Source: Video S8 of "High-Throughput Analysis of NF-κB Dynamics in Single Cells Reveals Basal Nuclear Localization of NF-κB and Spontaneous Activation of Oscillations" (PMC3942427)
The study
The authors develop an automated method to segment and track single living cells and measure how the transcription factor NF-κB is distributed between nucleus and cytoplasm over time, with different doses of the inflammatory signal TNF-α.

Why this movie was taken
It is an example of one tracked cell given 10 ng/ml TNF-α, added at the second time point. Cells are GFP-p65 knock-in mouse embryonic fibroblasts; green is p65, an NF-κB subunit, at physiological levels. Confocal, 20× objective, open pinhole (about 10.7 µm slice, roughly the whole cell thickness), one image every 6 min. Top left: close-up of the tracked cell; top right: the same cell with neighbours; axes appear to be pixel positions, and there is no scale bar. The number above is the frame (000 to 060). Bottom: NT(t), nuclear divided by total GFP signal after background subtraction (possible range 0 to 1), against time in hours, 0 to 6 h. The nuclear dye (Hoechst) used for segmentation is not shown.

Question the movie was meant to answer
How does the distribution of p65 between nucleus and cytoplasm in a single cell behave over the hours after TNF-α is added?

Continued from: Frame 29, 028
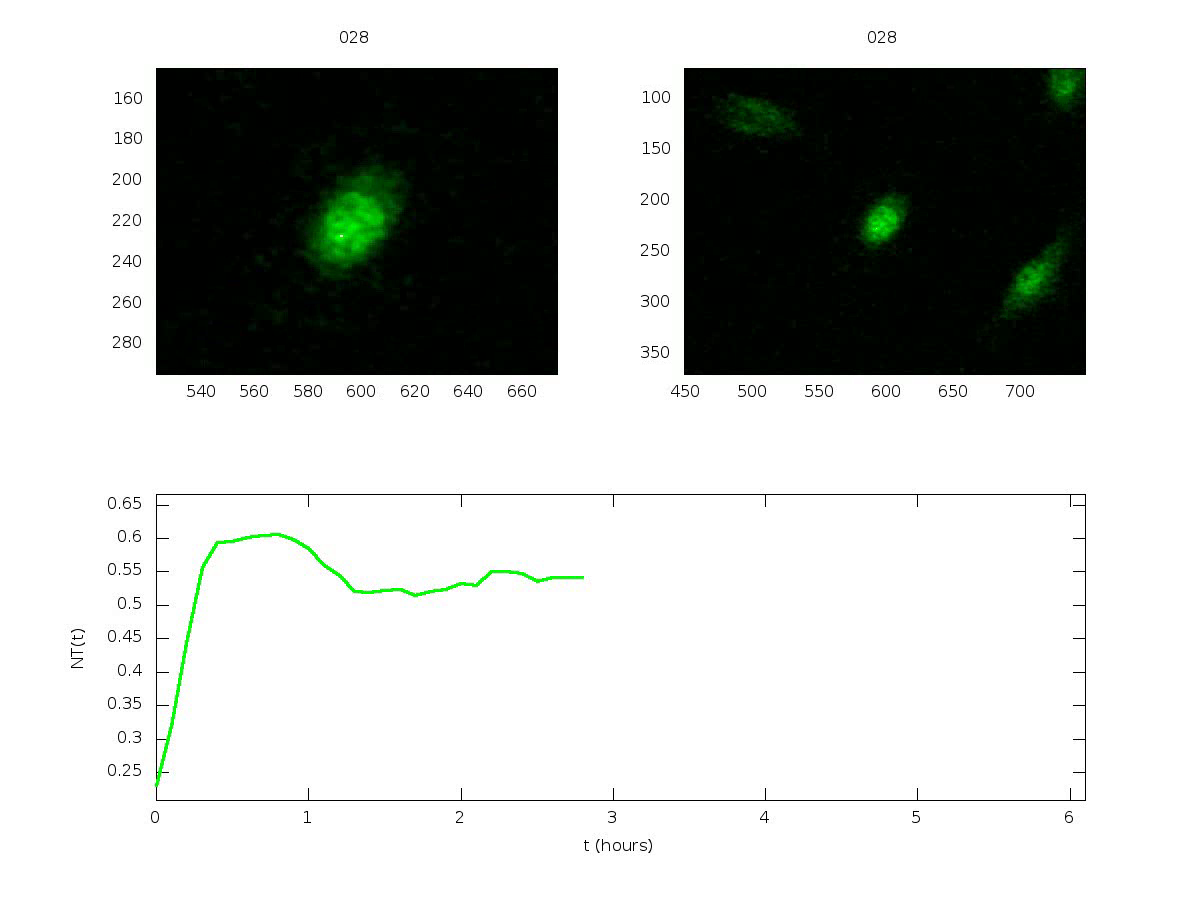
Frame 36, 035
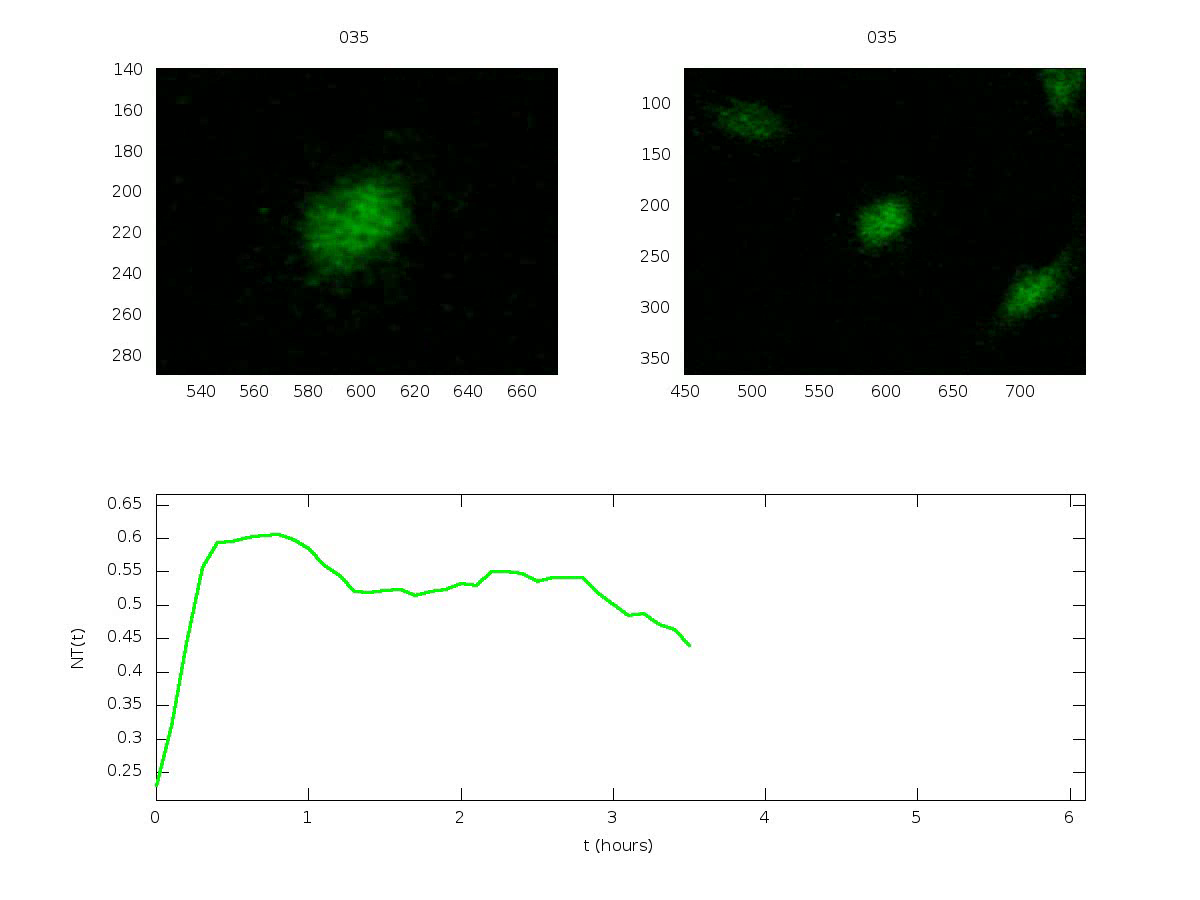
The tracked fibroblast has begun a clear second export of NF-κB, deeper than the first. NT falls from about 0.54 to 0.44 between roughly 160 and 205 minutes after TNF-α, with one brief pause, and is still falling. The bright nuclear region fades into a nearly even cell body. That undoes over 40% of the initial rise, so the last note's idea of a damped balance looks wrong: the plateau was a pause before another exit.

The second nuclear phase probably produced enough new IκBα to pull p65 out again. The deeper drop suggests that breakdown no longer keeps pace, perhaps because A20 or weakening TNF-α signalling has lowered IKK activity. Uniform bleaching would dim the cell without lowering this ratio, but the compact shape and blurred nuclear edge make the exact value less certain.

The brighter neighbour keeps a broad, weaker central signal without regaining its compact peak, and the dimmer one stays diffuse.

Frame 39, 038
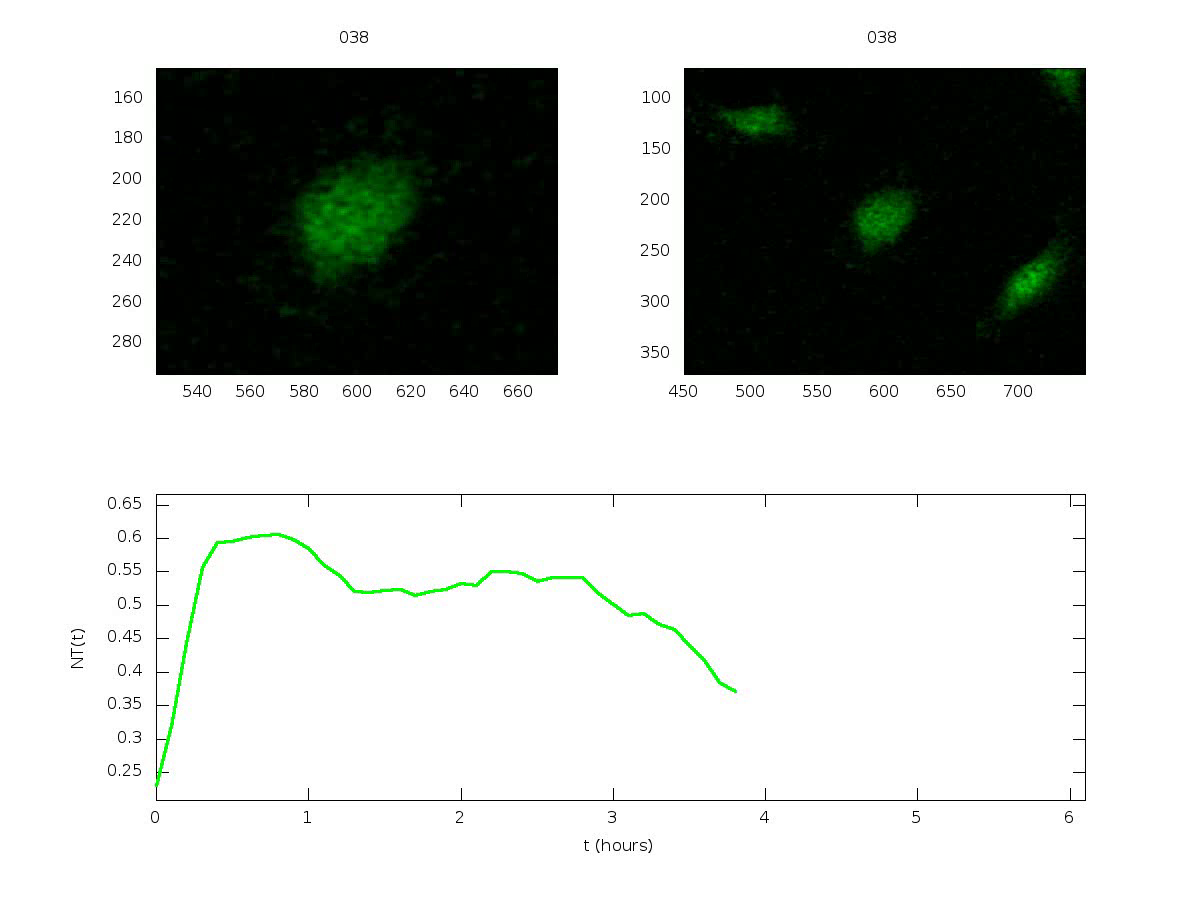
The tracked fibroblast continues its second export of NF-κB, faster than before. NT falls from about 0.44 to 0.37 in 18 minutes, reaching its lowest value since the first minutes of the response and undoing over 60% of the initial rise by about 220 minutes after TNF-α. The last step is smaller, but one step cannot show that export is ending. GFP-p65 now fills a slightly broader cell body almost evenly, as expected if nuclear p65 is spreading into the cytoplasm.

Newly made IκBα is probably accumulating faster than IKK can destroy it, so export outpaces import. The nucleus has not become dark again, so the cell has not visibly returned to rest; cytoplasm overlapping the nucleus in this compact cell could also hide further clearing.

The brighter neighbour looks somewhat brighter and more compact centrally by the end, and the dimmer one slightly so. Without clear nuclear edges, this could be re-entry, shape change or focus.

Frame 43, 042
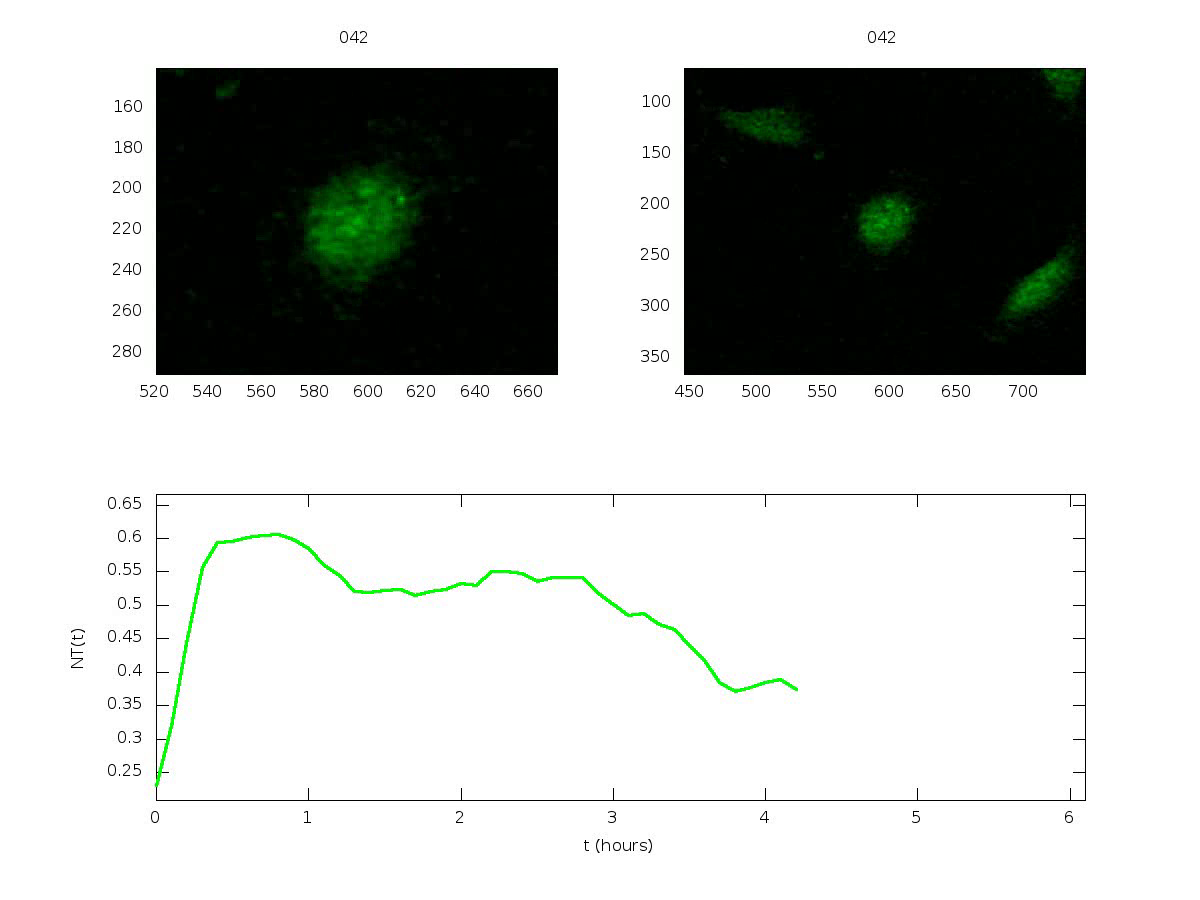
The tracked fibroblast has stopped its net export of NF-κB, so the smaller last step noted before was indeed the end of the fall. NT drifts from about 0.37 to 0.39 over 18 minutes, then drops back to about 0.375 some 245 minutes after TNF-α, too little to call a third entry. GFP-p65 still fills the compact cell body almost evenly, with neither a bright nor a dark nucleus.

Import and export have probably rebalanced, with new IκBα holding more p65 in the cytoplasm while residual IKK activity keeps freeing some. NT remains above its resting 0.23, but this compact cell's nucleus may overlap more cytoplasm, so part of the difference could be geometry.

The brighter neighbour loses its central concentration and p65 spreads along the cell body, while the dimmer one becomes more diffuse and elongated. Their earlier central brightening therefore did not develop into sustained re-entry.

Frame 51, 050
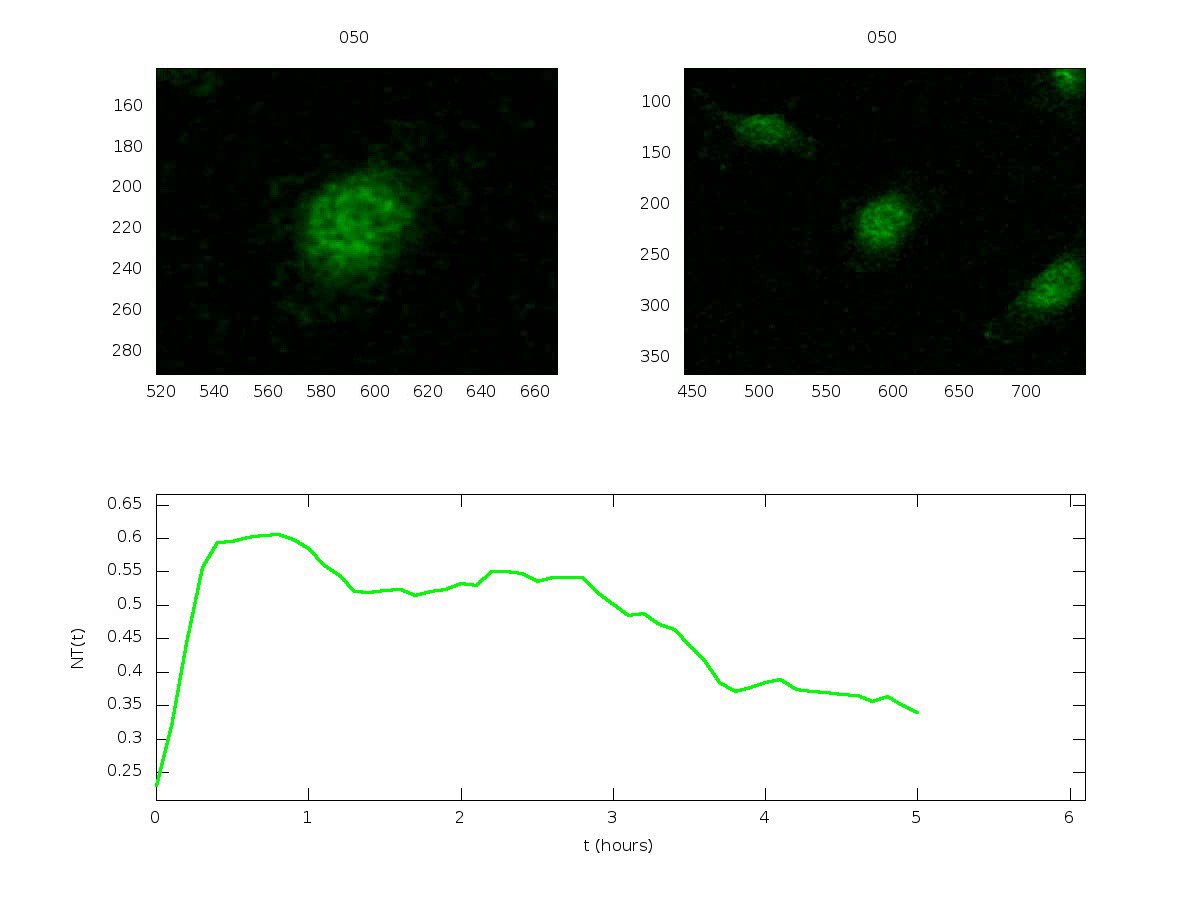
The tracked fibroblast is slowly returning more NF-κB to its cytoplasm, so the last note's end of net export was only a pause. NT eases from about 0.375 to 0.365 over the first 25 minutes or so, wobbles, then falls more steeply in the last 12 minutes to about 0.34 nearly five hours after TNF-α. About 70% of the initial rise is now undone, on average far more gradually than during the second export.

IκBα is probably keeping a small lead over its breakdown as IKK activity wanes. No third entry has appeared, which suggests that the cycle is damping in this cell.

In the latest frame GFP-p65 looks brighter and more central in all three cells, with faint processes around it. In the tracked cell this coincides with falling NT, so the bright centre probably includes thick perinuclear cytoplasm, seen in sharper focus. The neighbours' brighter centres therefore cannot be taken as re-entry.

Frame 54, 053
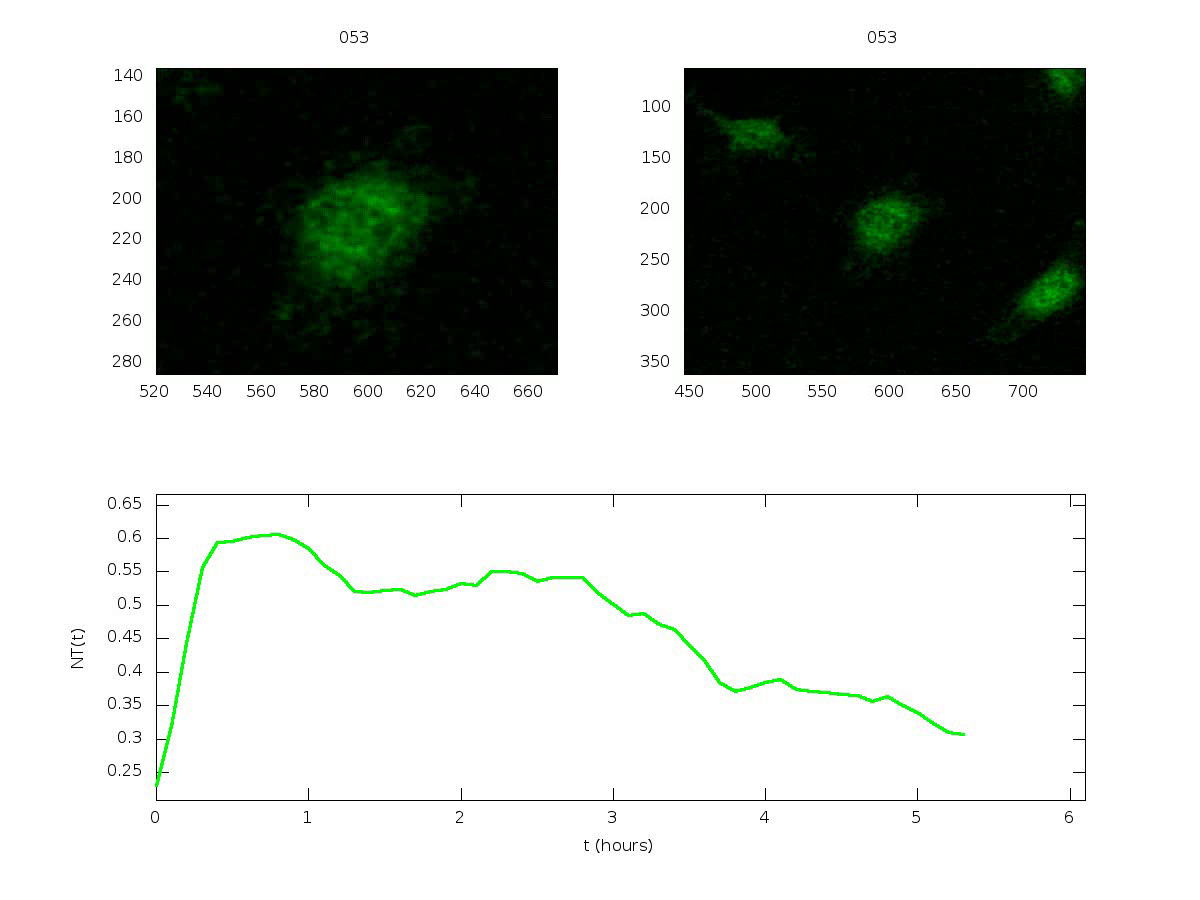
The tracked fibroblast keeps returning NF-κB to its cytoplasm at the faster pace of the last few images, bringing it close to its resting distribution. NT falls from about 0.34 to 0.31 in 12 minutes, roughly half as fast as the steepest second export, then barely drops in the last step. About 80% of the initial rise is undone some 310 minutes after TNF-α.

IκBα probably now outpaces its breakdown more clearly as IKK activity wanes, but one small step cannot show that export has ended. The image begins to agree with NT: the middle of the cell body is slightly dimmer and patchy, and brighter GFP-p65 forms a broken rim around it, probably cytoplasm around an emptying nucleus. The contrast is far weaker than at rest. The rounder cell probably stacks cytoplasm over its nucleus; a change in the segmented nuclear area, not shown, could also affect NT.

The brighter neighbour stays centrally bright without a clear nuclear edge, and the dimmer one is compact and somewhat brighter, so neither shows definite re-entry.

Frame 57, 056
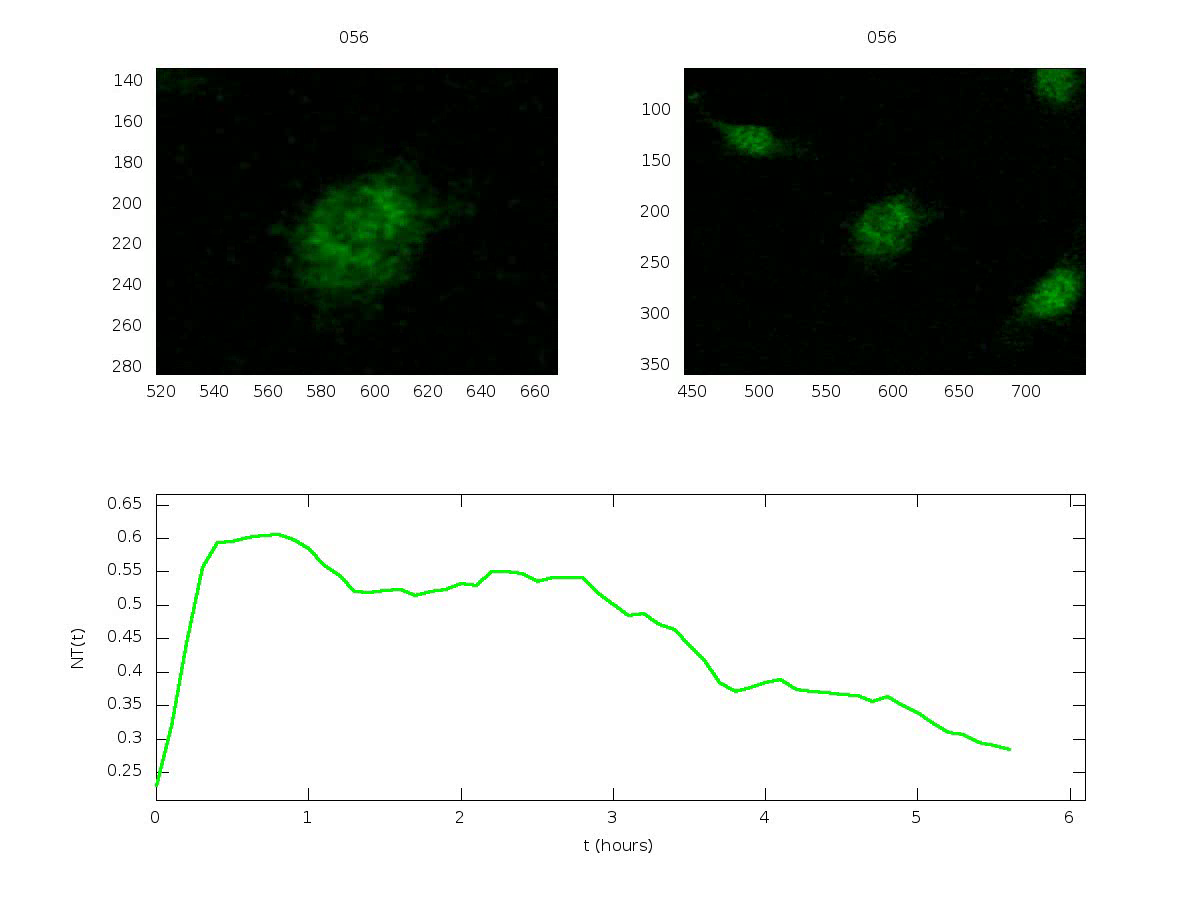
The tracked fibroblast is still returning NF-κB to its cytoplasm, but at a decreasing rate as it nears its resting distribution. NT falls from about 0.31 to 0.285 by roughly 330 minutes after TNF-α, with most of the drop in no single step, so the small step noted last time was not the end of export. About 85% of the initial rise is now undone.

The dimmer centre with its broken rim of brighter GFP-p65 persists through these images. This is probably the dark nucleus reappearing beneath perinuclear cytoplasm, since a lasting rim is hard to explain by noise alone. Individual dim patches still shift between images, so the nuclear edge cannot be drawn.

IκBα probably now holds most p65 outside the nucleus, and net export slows because little nuclear p65 is left to remove. Residual IKK activity, or cytoplasm overlapping the nucleus, could explain why NT is still above 0.23.

The brighter neighbour stays centrally bright and the dimmer one compact, without a clear nuclear boundary in either, so neither shows definite re-entry.

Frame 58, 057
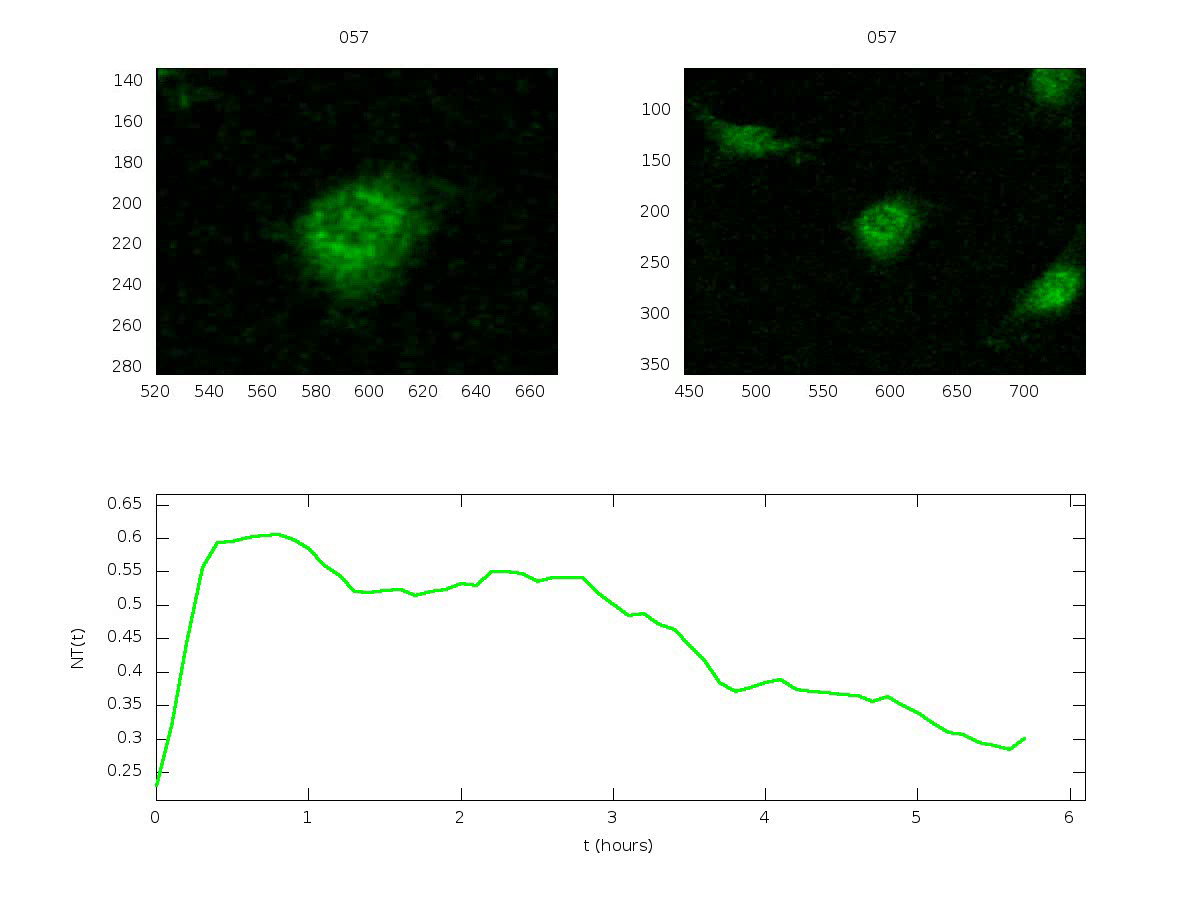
The tracked fibroblast's net return of NF-κB to the cytoplasm has paused, but it is not yet clear that any p65 is going back in. NT turns up from about 0.285 to 0.30 some 336 minutes after TNF-α, its largest single upward step in over three hours, yet only about 4% of the initial rise. The nucleus has not become a bright peak: the cell centre still shows small dim patches within brighter GFP-p65, as expected if most p65 is outside it.

The cell body is at most slightly smaller, within the fluctuation of the previous images; if that is real, more cytoplasm over the nucleus could raise NT without import. All three cells and the empty background brighten together, so the brighter cells do not mean more p65. If the step is real, residual IKK activity may briefly be freeing p65 faster than IκBα exports it.

The dimmer neighbour and the brighter one both show more of their processes, without a distinct nuclear peak, so there is no shared re-entry.

